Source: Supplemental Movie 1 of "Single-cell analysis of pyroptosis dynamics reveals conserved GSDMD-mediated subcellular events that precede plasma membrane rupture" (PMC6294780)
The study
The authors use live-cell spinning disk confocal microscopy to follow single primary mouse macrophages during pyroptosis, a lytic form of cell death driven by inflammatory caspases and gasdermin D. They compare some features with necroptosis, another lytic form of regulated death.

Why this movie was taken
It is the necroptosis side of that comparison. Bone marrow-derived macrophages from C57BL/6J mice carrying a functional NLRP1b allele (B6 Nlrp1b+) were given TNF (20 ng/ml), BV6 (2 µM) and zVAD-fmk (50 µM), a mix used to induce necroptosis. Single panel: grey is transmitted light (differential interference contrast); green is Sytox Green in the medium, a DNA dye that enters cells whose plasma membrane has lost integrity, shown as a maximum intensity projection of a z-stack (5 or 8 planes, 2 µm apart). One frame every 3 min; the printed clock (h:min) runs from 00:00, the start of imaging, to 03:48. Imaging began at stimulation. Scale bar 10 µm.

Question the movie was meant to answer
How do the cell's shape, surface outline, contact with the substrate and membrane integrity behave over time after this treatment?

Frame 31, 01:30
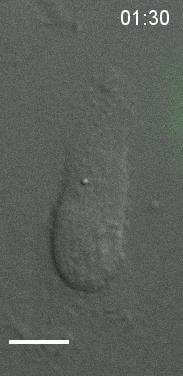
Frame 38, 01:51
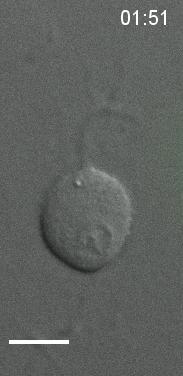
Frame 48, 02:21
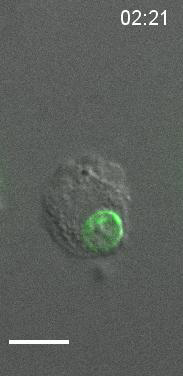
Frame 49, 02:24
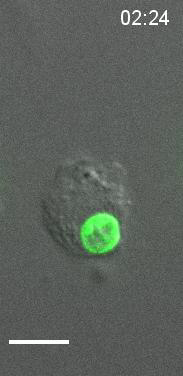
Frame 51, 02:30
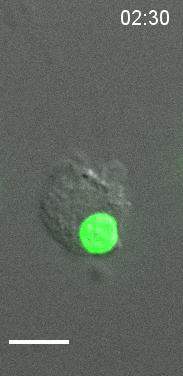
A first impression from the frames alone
Tethers at both poles move within one 6-min window just before lysis, and the clear lobe appears at the pole whose tether vanishes. Frames: at 02:03 and 02:09 blurred material lies beyond both poles. By 02:15 the arc and blob at one pole have folded against the dome, and the blob at the other pole has moved several µm inward. At 02:21 the first blob is gone and a clear, angular lobe sits at that pole, while the other blob persists to 03:48. Inference: a shared trigger (cortical contraction, calcium rise or sudden adhesion loss) may act on both poles shortly before rupture. The returned tether membrane, or a tear at its root, may set where the membrane lifts off. Coincidence or a plane change is possible in one cell.

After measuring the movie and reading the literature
Last footholds pull in shortly before lysis
In the one dying macrophage filmed, thin strands left at both ends after it rounded up were pulled in, in uneven steps that began at different times, during the last 25 minutes before it burst, and one strand's end disappeared as it burst; whether the strands affect when or where a cell bursts is untested.

This rests on 1 of 1 necroptotic cells; no second necroptosis movie exists in the paper, so repetition, cause and mechanism are untested. The simultaneity in the first reader's title did not hold when every frame was measured.

After TNF, BV6 and zVAD this macrophage shrinks from both ends and rounds up between 01:45 and 01:51, leaving thin strands at both poles. Both are then drawn in. The lower blob comes from 9.8 to 5.1 um from the cell edge between 01:57 and 02:03, pauses, and moves again at 02:09-02:15. The upper one stays near 16 um until 02:06, then comes to 3.2 um by 02:15, going from hooked to straight to compact. Both signals exceed same-frame noise, a granule inside the cell used as a second reference gives the same result, and the two move in opposite image directions. Drift is excluded. Only the second lower move overlaps the upper one, and overlap of such moves by chance is about 42%. The fitted radius shows neither contraction nor swelling in this plane.

In the lysis frame the upper blob's contrast falls from 33.5 to 6.6 and then to background, while the lower keeps about two thirds of its own. One of two blobs is thus lost locally, not through a general focus change; a lobe may hide or have absorbed it.

The link to the lobe is mixed. The outline after lysis has two bumps on the upper side: one at 90-110 degrees, matching the strand root at 93-95, and the larger clear lobe at 40-60, about 5 um away. The first Sytox signal is stronger on the upper side of the nucleus, in a single projected frame. With two poles, agreement by chance is about one in two.

The best-supported account, by inference, is late, sequential release of leftover retraction fibres after detachment (about 73%). A shared trigger remains possible (about 15%); a strand-set lobe or rupture site is unlikely but not excluded (about 9%).

The source paper reports detachment, rounding and protrusions at lysis, and Fig. 1a prints this cell with its strands, unmarked. Four pyroptosis movies sampled as stills cannot test the claim. The nearest paper opened found protrusions in necroptotic epithelial cells moving independently of damage sites; residual strands after retraction are familiar from apoptosis. What is left is a timing note in one cell, without membrane, actin or calcium markers and at 3-min sampling.

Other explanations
1. Shared trigger (calcium, contraction or sudden adhesion loss) acting on both poles just before rupture: about 0.15. For: overlap of both moves at frames 44-46; lysis between 02:18 and 02:21. Against: the bottom had come in 4.7 um at 40-42 with the top still; fitted radius 8.03-8.07 um in frames 42-47 shows no contraction or swelling in this plane, height unmeasured. The paper's ROCK/myosin inhibitors leave necroptotic blebbing intact but were not tested on strands. 2. Returned strand membrane or a tear at its root sets lobe or rupture site: about 0.09. For: upper blob vanishes in the lysis frame; a bump at 90-110 deg matches the root at 93-95; the first Sytox signal is weighted 3.1 px up and 1.2 px right in the nucleus, 0.7 px or less later. Against: the larger clear lobe is 30-40 deg away; dye asymmetry is one projected frame; with two poles a match by chance is about 1 in 2. 3. Focus, stage or drifting debris: about 0.03. Against: opposite motions, persistent bottom blob, two independent references, continuity with the cell. Focus does change blob sharpness, so rising z is not growth.

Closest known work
Nearest opened: PMC7305196 (keyword passages), MLKL in epithelial cells: protrusions extend, retract and shed 'seemingly independent of the primary sites of MLKL accumulation and membrane damage'; same death mode, but not adhesion strands or macrophages. What is left as new is only the timing: strand recoil at both poles in the last 25 min before lysis in one macrophage. PMC6294780 (opened): same cell, detachment and rounding, strands visible but undescribed. PMC12528690 (opened): apoptotic retraction leaves a substrate-bound membrane footprint; residual attachment is the same kind, but apoptosis, and left behind rather than recoiled. PMC5752838 (opened): review, no strand recoil in passages found. PMC5501695 (opened): PS exposure and vesicles in necroptosis; no matching passage. PMC5532237 (abstract only): geometry favours bleb sites in Dictyostelium; not lytic death.

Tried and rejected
First segmentation merged blobs with the cell, replaced by a circle fit. A check's frame-40 bottom position was scale-bar contamination; re-measured in a check, which moved the onset of the bottom's first retraction one frame earlier, to 40-41. A check's weak top plateau (z -3.2 to -5.4 against null to -4.5) was retested and passes in a check. A check's top search box misses the distal blob in frames 42-44, so it is used only from frame 46. Ring texture did not isolate one clear sector; the outline measure found two bumps, one of them at the root, against my reading, and DIC shading affects both. Pre-lysis swelling in this plane rejected. Pyroptosis movies were sampled, not tracked.

